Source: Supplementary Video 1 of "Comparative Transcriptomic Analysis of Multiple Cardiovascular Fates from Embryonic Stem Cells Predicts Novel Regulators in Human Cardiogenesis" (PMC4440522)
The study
The authors compare gene expression in human embryonic stem cells, cardiovascular progenitors, cardiomyocytes, smooth muscle and endothelial cells, then test selected signalling pathways during cardiac differentiation of human Y1 iPS cells grown as embryoid bodies (EBs).

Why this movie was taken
It is one of a pair comparing EBs given DMSO (solvent control) with EBs given lithocholic acid, a small molecule that blocks binding of ephrin ligands to EphA/B receptors; treatment ran from day 4 to day 20 of differentiation. The caption does not say which condition this file shows; from the numbering it is probably the DMSO control, but this is unsure. It is a single-panel view of many EBs; no fluorescent marker is mentioned and no label, clock or scale bar is visible in the frames supplied. The day of filming (probably about day 20), frame interval, playback speed, lithocholic acid dose used for the pair and scale are not stated.

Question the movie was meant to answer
Do any of the EBs beat under this condition, and if so which ones, what fraction, and with what rhythm?

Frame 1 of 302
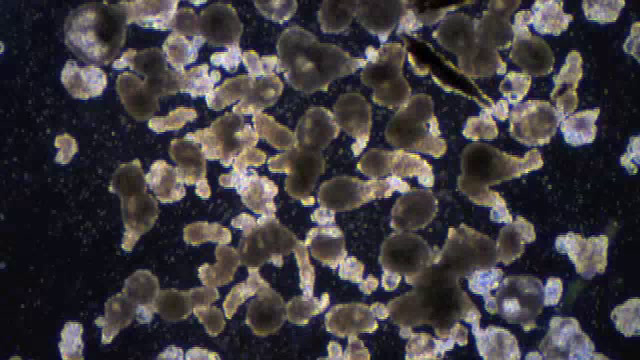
These are embryoid bodies, free-floating aggregates of differentiating human iPS cells in which cardiomyocytes can form beside smooth muscle, endothelial and other cells. In such cultures, immature cardiomyocytes typically fire on their own: calcium enters, more is released from internal stores, and sarcomeres shorten. Gap junctions pass the impulse between neighbours, so a connected patch contracts together and drags the passive tissue around it, while separate bodies usually keep their own rhythms. The experiment asks whether blocking ephrin binding to Eph receptors, contact signals that guide cell sorting and adhesion, changes how many bodies acquire this working muscle. This file is probably the solvent control, but that is unconfirmed.

The culture is already well past simple spheres and strikingly uneven. Some bodies are compact and smooth-edged, thick enough to block much of the light; others join into multilobed masses, probably by fusion, or taper into paler, knobbly extensions. A few rounded ones have translucent interiors, suggesting fluid-filled cysts, and small irregular clumps may be poorly growing or dying tissue. Without a marker, none of these shapes identifies cardiac muscle, and one still cannot show beating. The test is whether particular bodies shorten and relax repeatedly while unattached neighbours stay still.

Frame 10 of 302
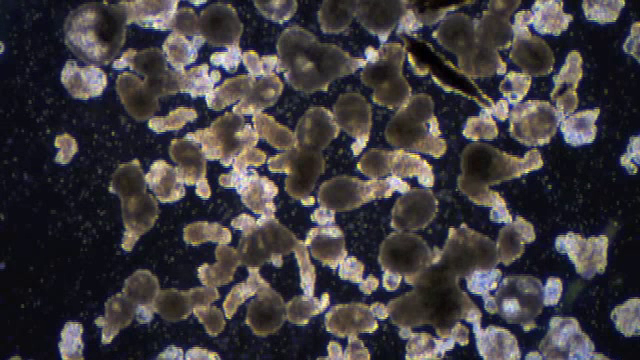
The embryoid bodies are already beating, so this culture does contain working cardiac muscle. The pale strand that links the dark lobed body to a small body below it is pulled sideways from about frame 3 and is back by frame 9, while the large irregular clump alone at the edge of the culture stays still. A local pull that returns within about six frames fits a muscle twitch and cannot be growth or drifting medium. The motor is probably a patch of electrically coupled cardiomyocytes in the lobed body or the strand, whose sarcomeres shorten as calcium rises and lengthen again as it is cleared.

The large fused mass begins its own contraction around frame 8. By frame 10 the pale clump on its far side and the small bodies at its margin are all drawn toward its dark centre, while the attached rounded body starts to move outward. Tissue converging from several sides puts the shortening muscle in the mass itself. The strand recoils just as the mass pulls, so at least two patches are working at different moments.

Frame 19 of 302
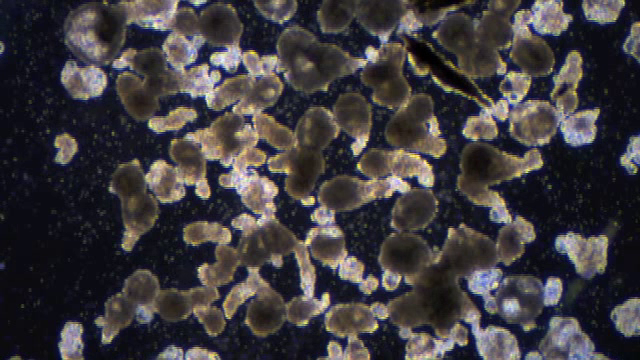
The fused mass reaches the peak of its contraction around frames 11-14 and then relaxes through frame 19, as its cardiomyocytes clear calcium and the stretched tissue recoils. At the peak the pale clump and the small attached bodies sit closest to its centre, the translucent cyst beyond them is dragged the same way, and the rounded body is pushed slightly outward, so its cleft with the mass opens. The pull takes only a few frames and the return takes longer, the usual shape of a cardiac twitch, in which force rises faster than it decays.

Other bodies now fire on their own. The dark body with tapering arms twitches near frames 12-15, shifting both arms and then recoiling, and a large body at the culture's margin pulls from about frame 13. The lobed, heart-shaped body on the opposite side follows near frames 16-22. These bodies are not joined and peak at different times, so each probably carries its own pacemaking cardiomyocytes. The longer chain of joined bodies stays still, which shows that the movement is not shared by the whole dish.

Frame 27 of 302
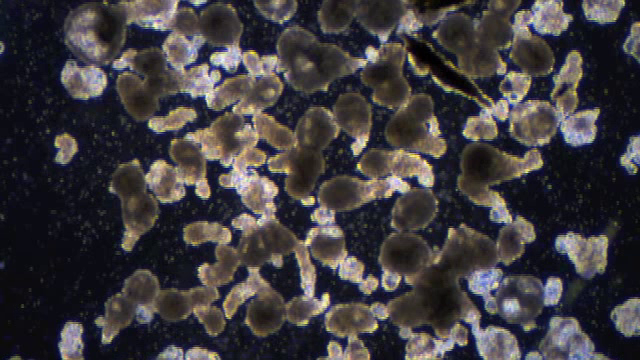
The fused mass finishes relaxing and rests, and the pale clump and rounded body around it settle back by about frame 24. The slight tightening of the cleft beside the rounded body is therefore the recoil phase: the cleft was wider while the mass was contracted. Passive cells and matrix probably store some of the pull and spring back as the sarcomeres lengthen, leaving no lasting change in contact.

While the mass is silent, a small pale elongated body near the heart-shaped one contracts around frames 22-28, so activity continues elsewhere on a separate clock. The heart-shaped body completes its recoil early in this stretch, and the body with tapering arms also returns to rest. The long chain of joined bodies still shows no pull. Bodies resting between beats look the same as bodies with no muscle, so a still outline over a few frames says little about what a body contains.

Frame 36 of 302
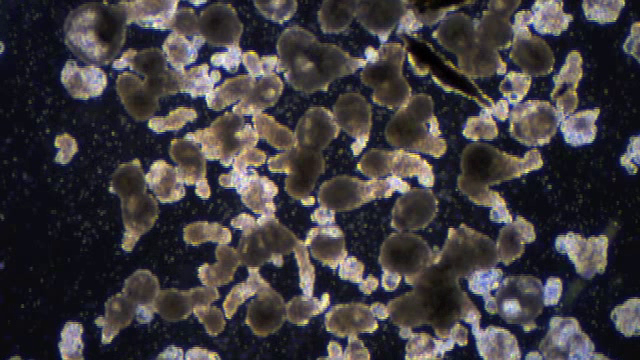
The strand under the dark lobed body is tugged again: a brief, weak deflection around frames 28-32 is followed by a larger one that starts by frame 36. Its first pull came near frame 3, so the strong event repeats after roughly 33 frames, which is the recurrence expected of a spontaneously firing patch. The small body at its lower end hardly shifts, so the thin strand bends under a pull that barely moves the denser tissue. Why a weak pull comes first is unclear. Two patches firing in sequence, or one contraction that swings the strand twice, would both fit.

The fused mass stays relaxed, so the strand does not need a pull from it. A compact body at the far side of the culture contracts near frames 31-37, and one in the crowded cluster near its middle pulls at about the same time. The long chain of joined bodies leading away from the lobed body remains still. Either its muscle is not being triggered at this stage, or it has not yet fired.

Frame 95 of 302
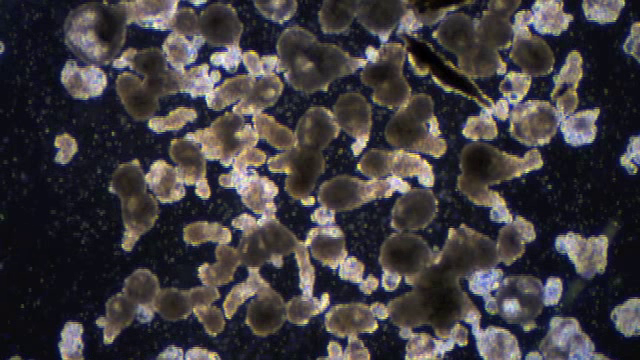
Many bodies now repeat their contractions, which establishes cardiac-like beating rather than isolated twitches. The fused mass contracts near frames 42-51 and 74-82. Each time it draws attached tissue inward while the rounded body moves outward by about a fiftieth of its diameter and the cleft opens. With the beat that began near frame 8, its cycle is about 33 frames. The body with tapering arms twitches at about frames 39, 65 and 91, a faster cycle near 26 frames, so the two run on separate pacemakers.

The long chain of joined bodies, silent until now, gives its first clear contraction at frame 48 and another at 85. Its tapered end swings toward the chain's middle while the rounded body beside it is thrust outward, and both ease back over about ten frames. Nearly simultaneous movement along the chain suggests that an impulse spreads through coupled cardiomyocytes, though direct mechanical pulling could do part of this. Its early silence while the strand pulled twice may mean a missed beat or failed conduction from a neighbour.

The strand itself is pulled strongly again around frames 36-43 and 68-73. Everything recoils, so fusion or tearing is not the cause.

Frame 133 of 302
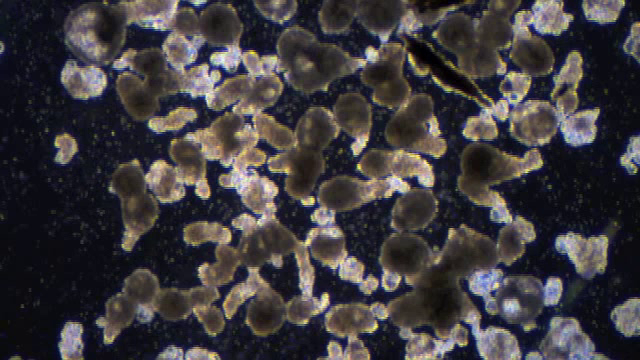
The fused mass beats once in this stretch, from about frame 107 to 116, opening its cleft with the rounded body and drawing the pale clump inward. It is relaxed by frames 127-133, so no second beat occurs there. Onsets near 8, 42, 74 and 107 put it on a nearly steady 33-frame cycle. Steady repetition suggests a stable pacemaker, whose spontaneous depolarisation resets after each beat.

The long chain contracts again from frame 123 and is recoiling by 133, about 37 frames after its last beat. Around it, the lobed body and strand keep their own two-step pattern: a weak pull around frames 94-99, a strong one at 106-110, and another weak one near 132. The strong strand pull now starts about 21 frames after the chain's contraction at 85, as it did after the one at 48. That repeated delay makes coupling between chain and strand possible, either electrically or by mechanical tugging.

The body with tapering arms twitches near frame 117. The pale tapering bodies above the mass also shift and return around frames 92-102, so they too are mobile. Widespread beating at different moments points to muscle in many separate bodies.

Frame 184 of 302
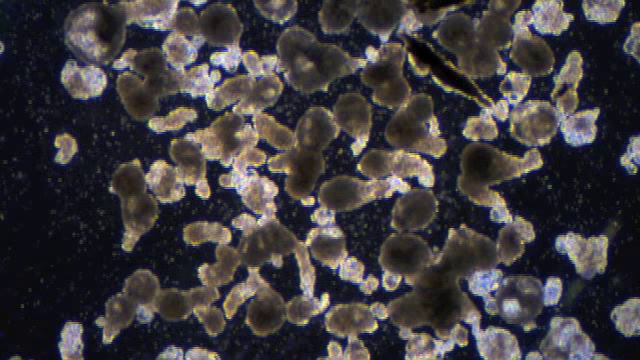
The fused mass makes two full beats, near frames 140-148 and 173-182, and its cleft with the rounded body opens during both. The narrow cleft around frames 162-171 is its resting state, and the partial closure by 184 is recoil. The translucent cyst and the pale clump beyond the mass are pulled toward it on the same beats. Force therefore travels through attached tissue well beyond the cleft, while the bodies carrying it may hold no muscle of their own.

The dark body with tapering arms twitches at about frames 144 and 170, keeping its 26-frame cycle. The heart-shaped body on the opposite side of the culture does so about three frames later each time. They are not visibly joined, so similar pacemaker rates by chance are the simplest explanation. The long chain contracts from frame 158, and the strand is pulled strongly at 144-149 and 177-182, about 20 frames after each recent chain contraction.

The strand and mass, by contrast, are changing their order: the strand's strong pull once came before the mass contracted and now comes about four frames after it starts. Independent clocks would drift in this way.

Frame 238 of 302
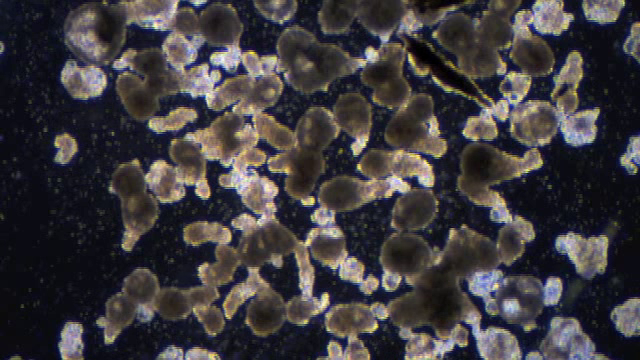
The fused mass beats once from about frame 206 to 215, with the cleft open, and rests with it closed around frames 229-237. The rounded body moves outward during the beat as the tissue on the other sides moves in. The mass is therefore the likelier motor, and the rounded body is probably pushed or levered by it.

The long chain contracts twice, from frames 192 and 230, a gap of 38 frames against 34-38 for its previous beats. Its rhythm is thus fairly regular but not exact, as expected for immature cardiomyocytes that pace themselves. The strand gives its weak pull at about 196-201 and its strong one at 211-217, again roughly 19 frames after the chain starts, so these two linked tissues hold a stable order. The weak pull comes as the chain relaxes, and part of it could be passive recoil.

The body with tapering arms keeps twitching, near frames 197 and 223, and the pale tapering bodies shift and return around 217-226. Separate bodies still beat out of step, which argues against a shared mechanical disturbance. The movie does not report ephrin signalling, so it cannot say why some bodies beat and others do not.

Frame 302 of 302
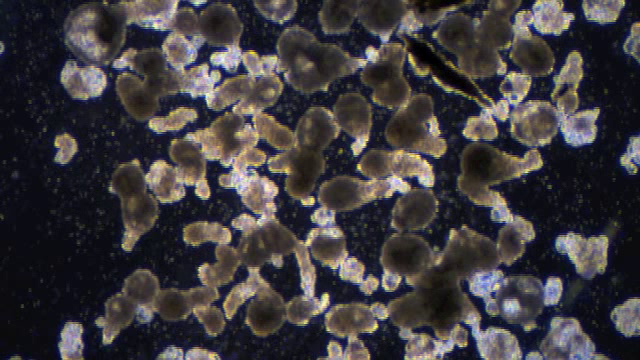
The culture is still beating at many sites as the movie ends. The fused mass completes its eighth and ninth contractions, around frames 239-247 and 272-280, opening the cleft each time and closing it again by about frame 289. Nine onsets, from about frame 8 to 272, average 33 frames apart with little variation, so this pacemaker is steady. The dark body with tapering arms twitches near 250 and 276 on its 26-frame cycle and starts to pull once more in the last frame.

The long chain contracts from frame 265, its seventh visible beat. The strand is pulled strongly at 246-252 and 283-291, with weaker pulls near 238 and 272-279. Its strong pulls still follow the chain by 16-18 frames, but they now start 7-12 frames after the mass, whereas early on they came first. The chain and strand therefore look coupled, and the mass appears independent of both.

The bodies end with the same contacts they had at the start, so the tissue recoils elastically after each beat rather than fusing or tearing. Coupled cardiomyocytes are the likeliest motor, although no calcium or muscle marker confirms it. Without a confirmed condition, this activity cannot be tied to ephrin signalling.

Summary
Many of these embryoid bodies beat throughout the movie, and most keep their own rhythm. Coupled cardiomyocytes probably fire spontaneously, let calcium in and shorten within a few frames; passive cells and matrix then recoil more slowly as calcium is cleared. The large fused mass contracts nine times, starting near frames 8, 42, 74, 107, 140, 173, 206, 239 and 272. Each time it draws the clumps around it inward, while the attached rounded body moves outward and the cleft between them opens. The long chain of joined bodies is silent until frame 48, then contracts seven times (48, 85, 123, 158, 192, 230, 265). The pale strand under the dark lobed body is pulled strongly near frames 4, 38, 70, 109, 146, 179, 213, 248 and 289, usually after a weaker pull. The dark body with tapering arms twitches every 26 frames. At least one large irregular clump stays still, so drift or whole-field flicker cannot explain this. Everything springs back, with no lasting growth, fusion or detachment.

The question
Largely answered. At least 15 bodies or joined groups, among several dozen, show repeated local movement. They include the fused mass, the chain, the lobed body with its strand, the body with tapering arms and the heart-shaped body. An exact fraction cannot be given, because attached bodies are dragged by their neighbours and weak muscle may be missed. Cycles range from about 24 to 66 frames: 26 for the tapering-arm and heart-shaped bodies, 33 for the mass, about 36 for the chain, and about 45 for a large body at the margin. Most are fairly regular and unsynchronised between bodies. If played at 30 frames per second, which is not stated, this would be about 27-75 beats per minute; plated beating human iPS bodies elsewhere averaged about 61 (PMC4691644). The companion movie shows clear beating in only one joined pair, on a cycle of about 64 frames. Its bodies are also smaller and sparser. If this file is the solvent control, the contrast would fit fewer beating bodies when ephrin binding is blocked, but the assignment is unconfirmed and this is one field of each.

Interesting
First, the chain and strand seem coupled while the mass is not. From frame 48 each strong strand pull starts 16-21 frames after a chain contraction, whereas its timing against the mass slides from about 5 frames ahead to 12 behind. Slow conduction through the lobed body, mechanical tugging or two similar clocks could explain this. I have moderate confidence in the order and low confidence in the cause. Calcium imaging, cutting the link or gap-junction block (which can also change beating) would test it.

Second, the chain misses its early beats although the strand is pulled twice before frame 48, and the pale tapering bodies above the mass beat about every 40 frames but skip near frames 55 and 260. Failed conduction or pauses in an immature pacemaker could both do this. Longer recordings with voltage or calcium dyes would separate them.

Third, the tapering-arm and heart-shaped bodies, far apart and not visibly joined, keep the same 26-frame cycle with an offset of only 1-5 frames through eleven beats. Similar intrinsic rates are the simplest reading, with low confidence; a longer recording should show them drift apart. Other bodies with almost the same cycle do drift, as expected of independent pacemakers.

